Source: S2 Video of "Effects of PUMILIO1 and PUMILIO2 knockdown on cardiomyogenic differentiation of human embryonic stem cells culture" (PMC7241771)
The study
The authors use lentiviral shRNAs to knock down the RNA-binding proteins PUM1 and PUM2 together in human embryonic stem cells (NKX2-5 eGFP/w HES3 line), and test what this does to pluripotency genes and to in vitro differentiation into heart muscle cells.

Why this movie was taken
It accompanies the monolayer differentiation experiment, in which contractions of the cultures were counted by eye by three blinded observers. Two labelled panels are side by side: left, cells transduced with a scrambled control shRNA (shSc); right, cells transduced with shRNAs against PUM1 and PUM2 (shPUM1-2). Both are at day 15 of the monolayer cardiac protocol. The view looks like unstained transmitted light; no fluorescent marker is shown, and brightness reports no specific protein. The labels and caption below the panels are fixed. No clock or scale bar is visible, and frame interval, playback speed and magnification are not stated. Many frames are duplicates (about 176 distinct of 761).

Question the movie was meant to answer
Is there contractile movement in each monolayer, and how do its frequency and extent compare between the two panels?

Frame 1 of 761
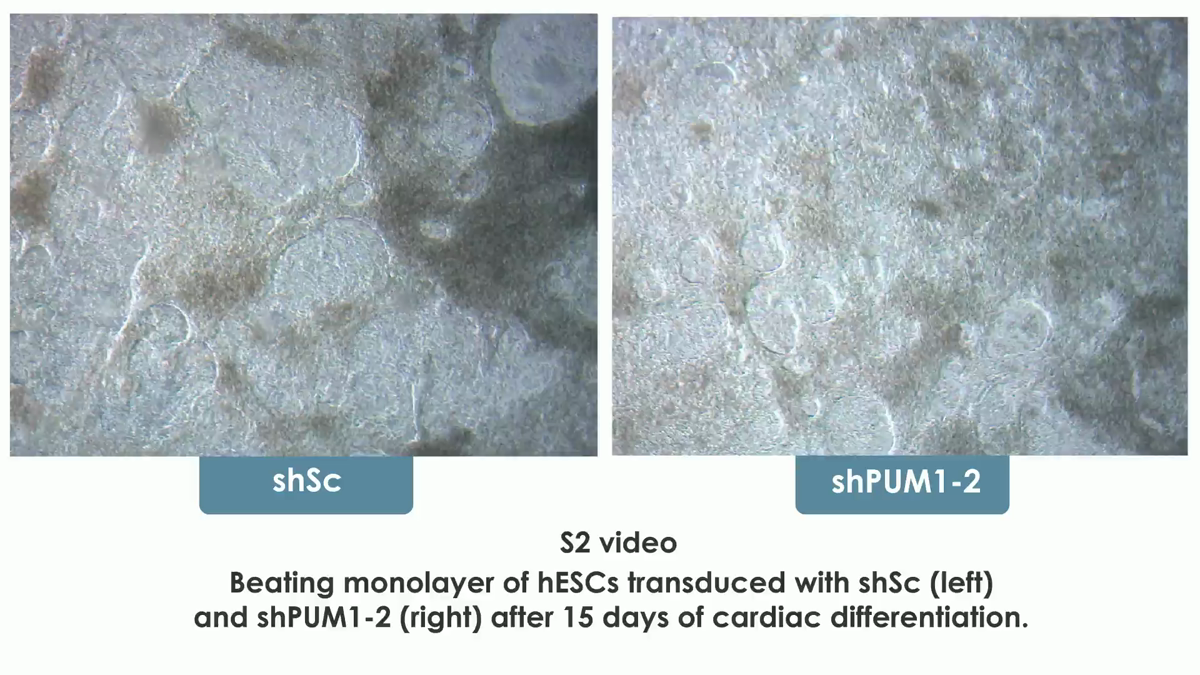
Two human embryonic stem cell cultures have spent 15 days in a monolayer cardiac protocol, long enough in similar protocols for cardiomyocytes to assemble sarcomeres, couple through gap junctions and beat spontaneously. In such cells a pacemaking depolarisation spreads from neighbour to neighbour, calcium enters and triggers more release from internal stores, and myosin pulls on actin, so a coupled patch shortens together and tugs on passive tissue around it. PUM1 and PUM2 bind the 3′UTRs of target mRNAs and usually repress them; the experiment asks whether losing both alters how much contractile tissue forms or how it beats, compared with the scrambled control.

Both cultures are now dense and uneven rather than true single-cell sheets. In the control, cells have piled into thick ridges and one large mass that transmit less light, enclosing thinner rounded areas with sharp borders. The knockdown culture has smaller, more scattered thickenings and several rounded, possibly cyst-like structures. These differences may only reflect the chosen fields. Without a cardiac marker, thickness does not identify cardiomyocytes, and one still cannot show contraction or its phase; rhythmic displacement of these ridges and rims that then recoils would.

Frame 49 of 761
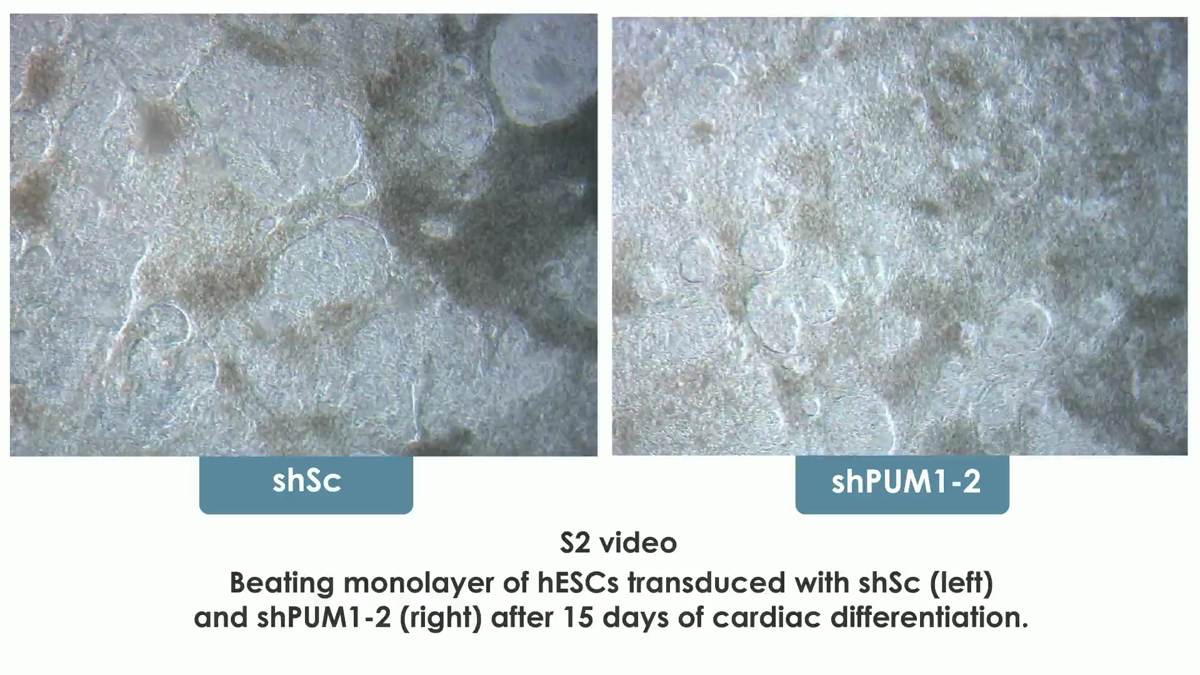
Both cultures contract within this interval. The knockdown completes one whole beat by about frame 35 and starts another near frame 37. Each time, tissue along the edge of the field opposite the rounded structures shortens first and draws its neighbours toward that edge; the movement then reverses as tissue nearer the rounded structures shortens in turn. This order fits a sheet of coupled cardiomyocytes in which excitation enters from or beyond that edge and passes from cell to cell, each group releasing calcium and engaging myosin slightly after the last. The rounded structures barely move, so they are probably passive.

The control rests until about frame 43, then begins one pull inside the dense mass. By frame 49 the mass's clear gap has shifted inward, and the ring wedged against the mass is drawn toward it and lengthened by about 4% of its width. Its cells had presumably been in diastole, with calcium low and pacemaker currents bringing the membrane to threshold. Each culture follows its own pacemaker, and one onset in the control does not yet give a rate.

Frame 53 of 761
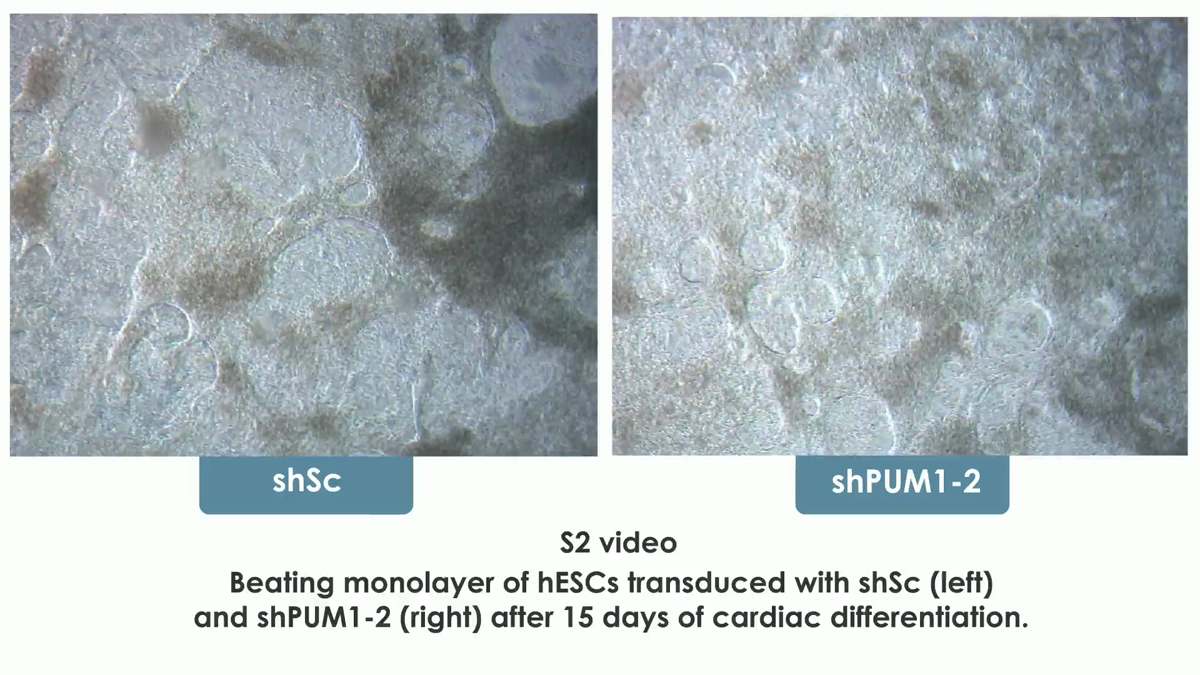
The control is near the height of a contraction, and a second contractile site has joined the first. The dense mass holds its inward pull, so the ring is now stretched toward it by about 5-6% of its width; this lengthening makes it look flatter. Tissue at the far end of the ridge also draws together, pulling the isolated dark clump and the ridge's dark thickening toward each other. The bridge between the two sites, including the ring, is stretched rather than shortened, as expected of passive or weaker tissue between two groups of cardiomyocytes. The ridge end lags the mass, so excitation probably reaches it by conduction along the ridge, though independent pacing cannot be excluded from one beat.

The knockdown is late in its second beat. Tissue near the edge that shortened first is being carried back past its resting place, while the thickening near the rounded structures eases from its own pull. Cells that fired first are probably releasing as later ones still hold tension.

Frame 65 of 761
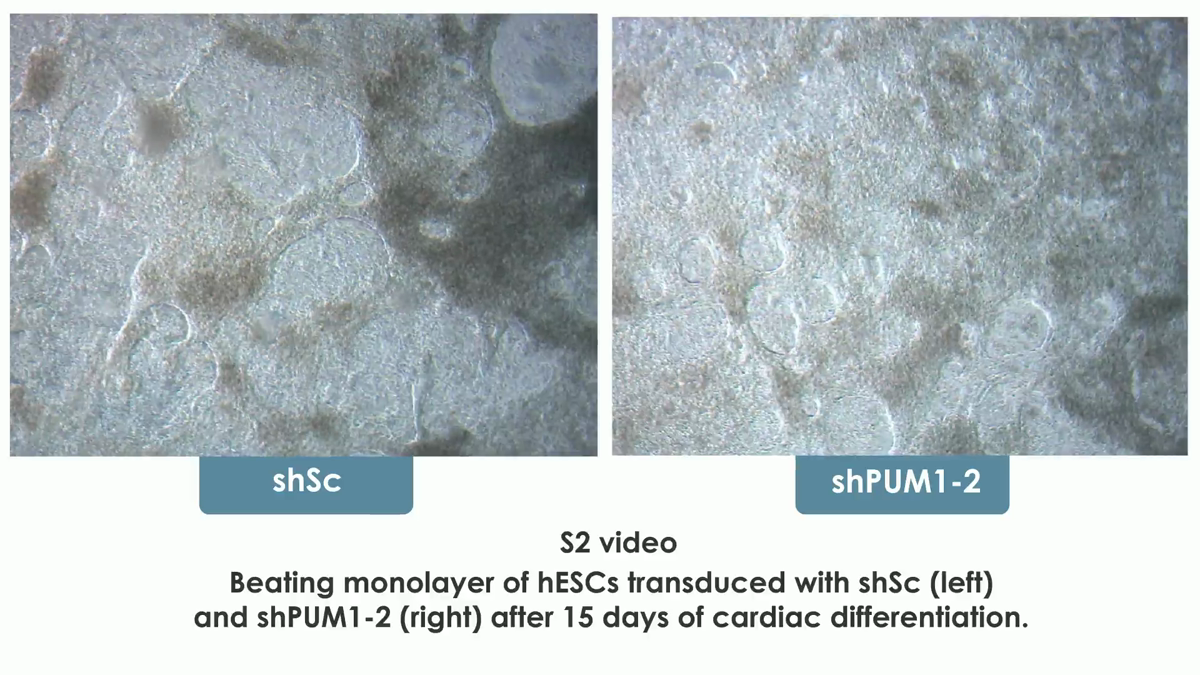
The control completes its beat. The pull holds to about frame 57, then the mass lets go first: its clear gap swings back while the dark clump at the ridge's far end is still drawn in. The clump follows a few frames later, and the ring shortens back toward its resting, rounder shape, with only a small residue of strain at frame 65. The site that contracted first thus relaxes first, which fits excitation and calcium clearance arriving later at the ridge end. As SERCA and the sodium–calcium exchanger lower cytosolic calcium, myosin detaches, and the stretched bridge and matrix probably provide the recoil.

The knockdown also finishes its second beat. Its tissue returns to rest by about frame 63, so both cultures are nearly still at the end of this interval. The knockdown has now contracted twice and the control once, but their pauses happening together here is coincidence between separate dishes.

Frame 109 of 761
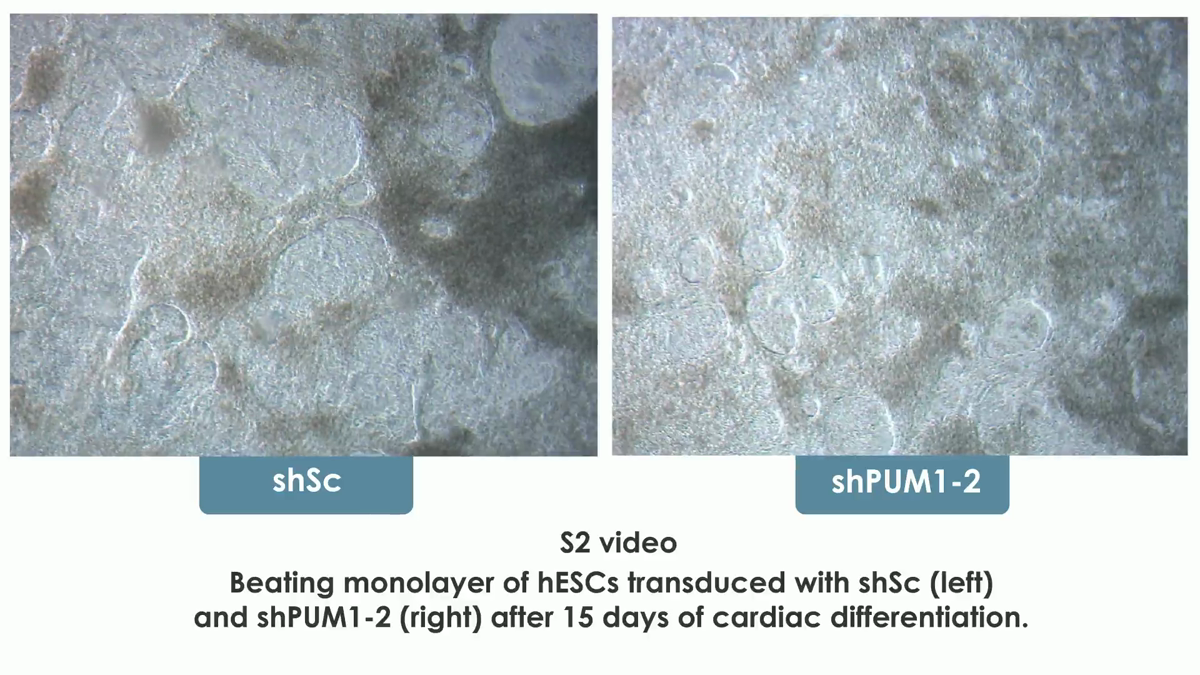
Both cultures start a new contraction before this interval ends. The control first settles and rests for most of it, with the ring and the mass's gap in place. Around frame 105 the part of the mass beside the large, thin round area begins to shorten, and by frame 109 the mass again draws the ring toward it. The ridge end has not yet joined. This is the second pull from the same starting place, which favours a fixed group of leading cells reaching threshold about 60 frames after their first firing.

The knockdown completes a third beat, from about frame 71 to 97, rests briefly, and starts a fourth near frame 105. At frame 109 the tissue along its leading edge is pulled fully toward that edge while the thickening near the rounded structures has hardly moved. Its intervals are about half the control's so far. Faster pacemaker depolarisation, or a different mix of pacemaking cells, could produce this; the movie does not tell which.

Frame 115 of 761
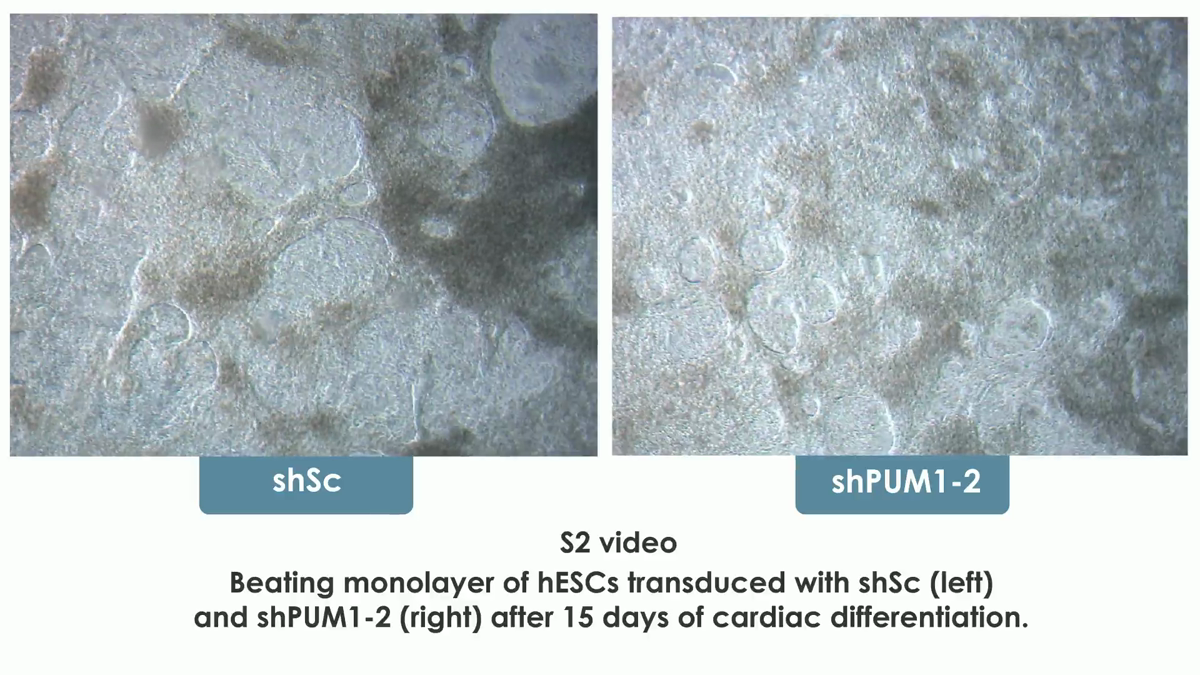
The control's second contraction builds to near its peak. The ring is stretched toward the dense mass by about 5% of its width, the mass's gap is drawn inward, and tissue at the ridge's far end joins, pulling the dark clump toward the ridge. The mass leads the ridge end by a few frames, as in the previous beat, and repetition of this order makes conduction between the sites more likely than two independent pacemakers. More myosin cross-bridges are presumably engaging at both sites while the bridge between them bears their tension.

The knockdown's wave of shortening crosses its field in the same interval. Tissue near the leading edge reverses direction, while the thickening near the rounded structures reaches its greatest pull toward that edge at about frame 113 and then eases. One part is releasing as another shortens, so the beat is a travelling contraction rather than a simultaneous one. It is not weaker or absent; different regions simply peak at different moments.

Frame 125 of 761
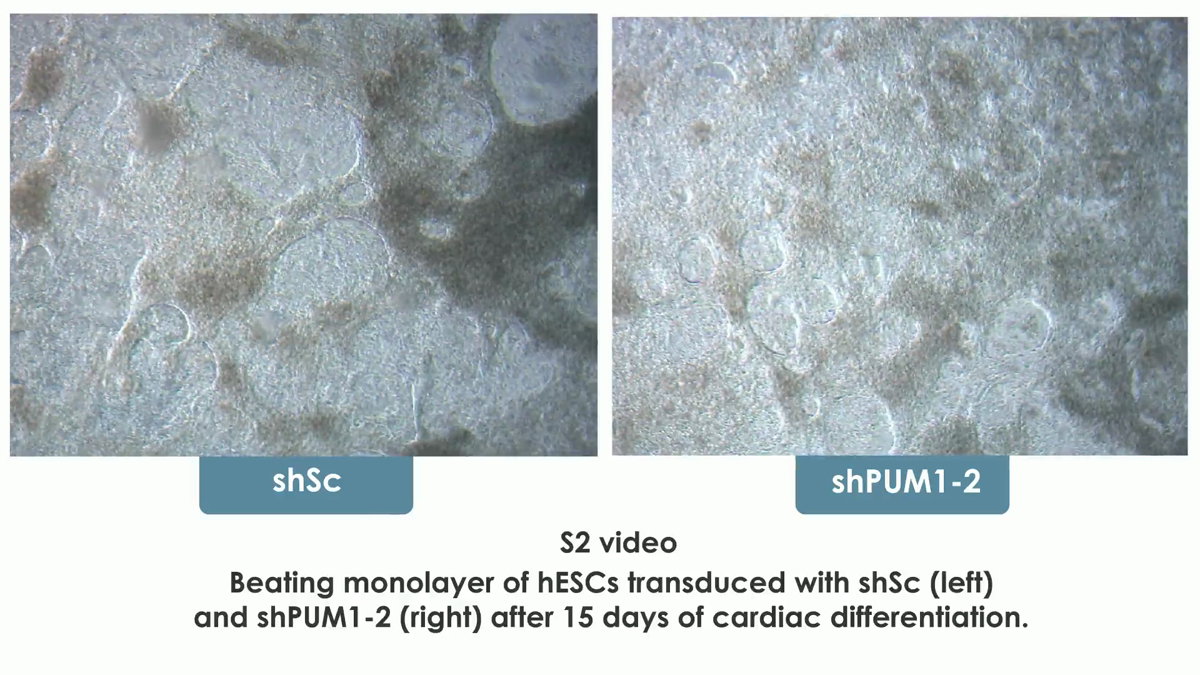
The control passes its second peak and relaxes. The pull is greatest at about frame 117; then the mass's gap begins to swing outward while the dark clump at the ridge end is still held. By frame 125 the ring has lost most of its stretch and the clump has nearly returned. The mass again releases ahead of the ridge end, the same order in which they contracted. Falling calcium is probably freeing myosin from actin at each site in turn, and elastic recoil of the bridge and matrix restores the ring.

The knockdown is also late in a beat. Tissue near its leading edge reaches the furthest point of its return swing at about frame 121 and then settles back toward rest, and the thickening near the rounded structures has moved slightly beyond its resting place. This overshoot probably comes from cells downstream still shortening as the first ones relax, so the passive and active parts of the motion are mixed.

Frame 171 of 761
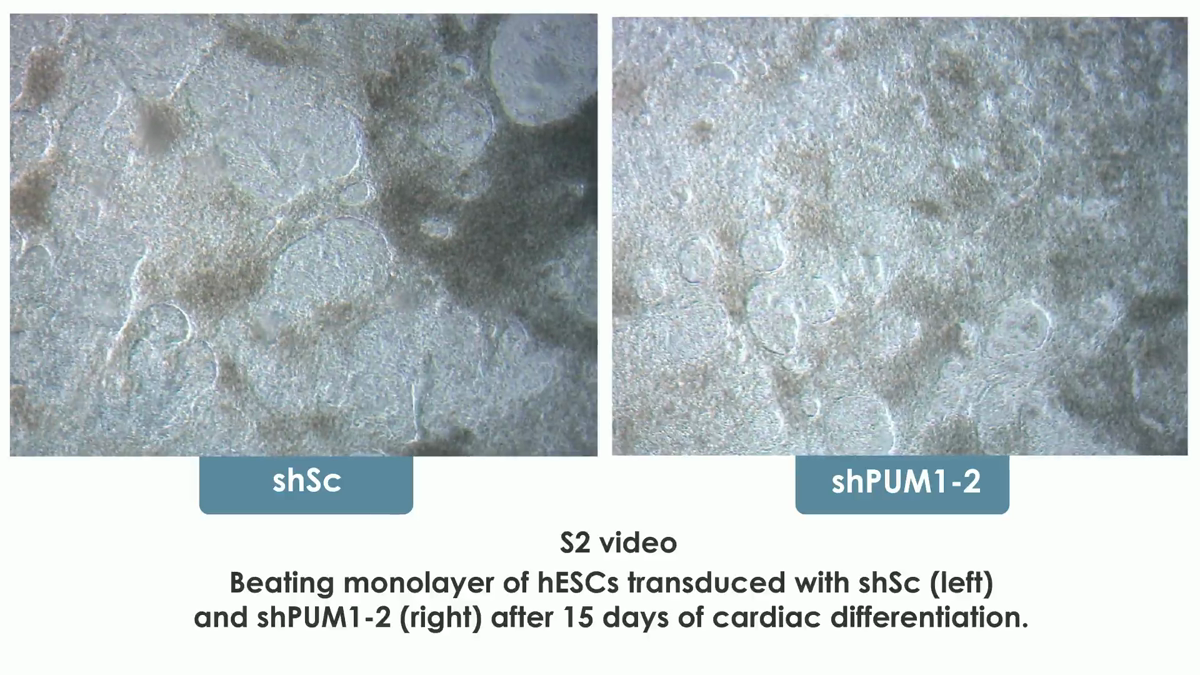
The control rests through most of this interval and then contracts a third time. Its residual strain fades by about frame 131, and the mass, ring and ridge stay still until the first movement near frame 167, about 62 frames after the previous onset. By frame 171 the mass has again drawn its gap inward and stretched the ring toward itself, while the ridge end is just beginning to follow. The long flat pause is diastole: calcium is presumably low, few cross-bridges are bound, and pacemaker currents are bringing the leading cells to threshold.

The knockdown does not rest for so long. It finishes its fourth beat, completes a fifth between about frames 137 and 161, and begins a sixth near 169, with tissue at its leading edge now pulled fully toward that edge. The interval between its onsets remains near 32 frames, so it has fired twice for each control beat. Shorter pauses between contractions, not hurried contractions, account for most of this.

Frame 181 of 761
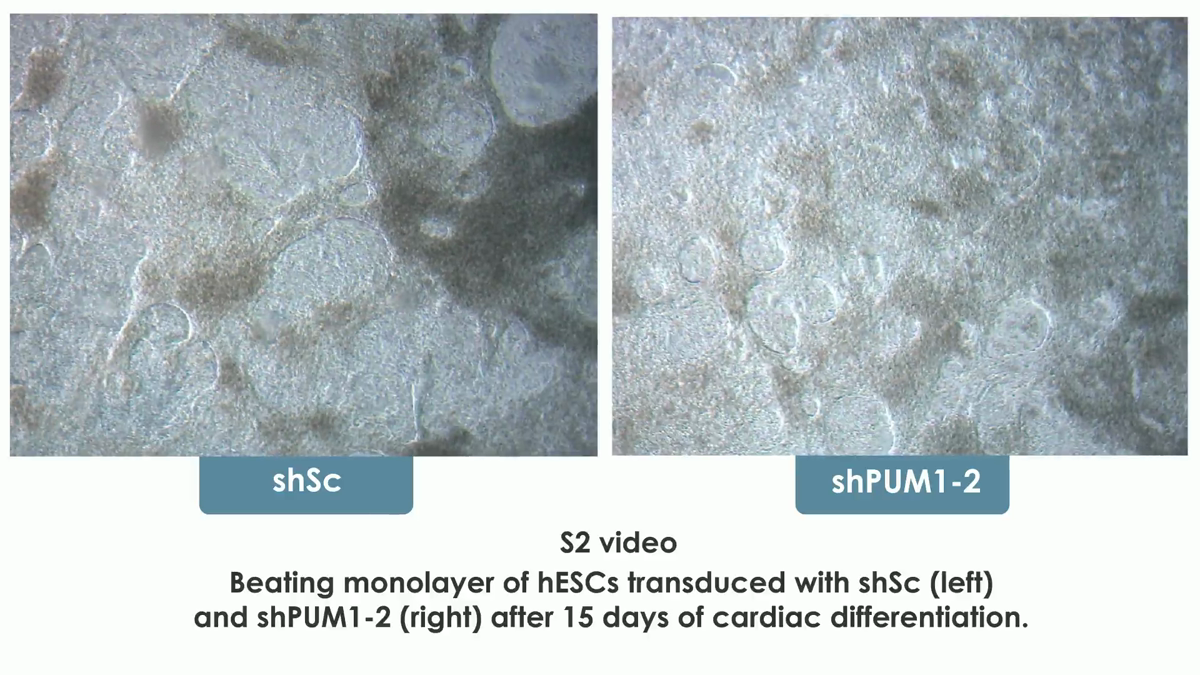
The control reaches the peak of its third contraction and starts to release. The pull present at the start of the interval deepens until about frame 179, with the ring stretched toward the mass by about 6% of its width and the ridge's far end drawing the dark clump in. At frame 181 the mass's gap has already begun to swing back, whereas the ridge end is still at full pull. This is therefore late systole rather than a new onset. The strength of the pull matches the earlier beats, as expected if the same coupled cells are recruited each time.

The knockdown's sixth contraction passes across its field. Tissue near the leading edge reverses from its first pull, and the thickening near the rounded structures peaks at about frame 179, some 8 frames after the tissue at the leading edge. Coupling through gap junctions could account for such a delay, but motion shows when tissue shortens, not when it is excited.

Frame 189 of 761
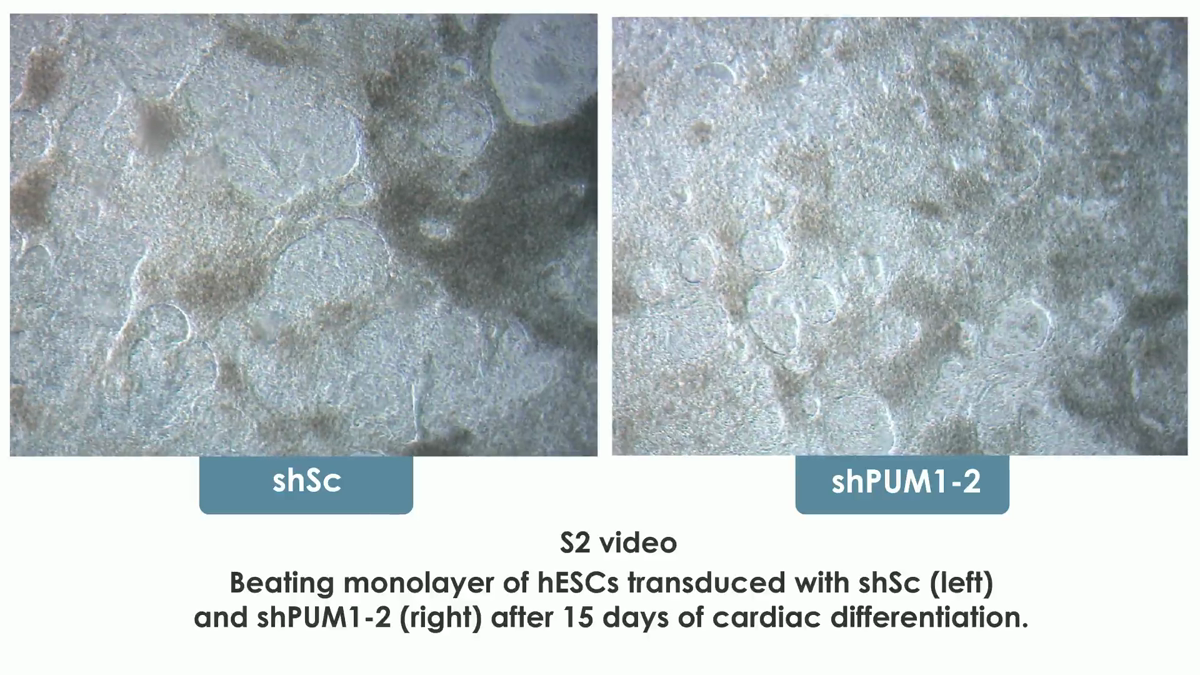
The control relaxes from its third contraction. The ring is still stretched early in the interval, then shortens back until only about 1% of its width remains as strain at frame 189. The mass's gap returns first, swinging slightly past its resting place, and the dark clump at the ridge end follows. Calcium is presumably being pumped back into stores and out of the cells, so myosin detaches and the elastic bridge between the two contractile sites recoils. The outlying fold and the large, thin round area hold still throughout, so the strain belongs to the tissue and not to movement of the dish.

The knockdown is in the second half of its sixth beat. Tissue near the leading edge swings beyond its resting place, while the thickening near the rounded structures recovers from its pull. The first region is probably being drawn back by later-contracting neighbours, so its cells need not still be generating force.

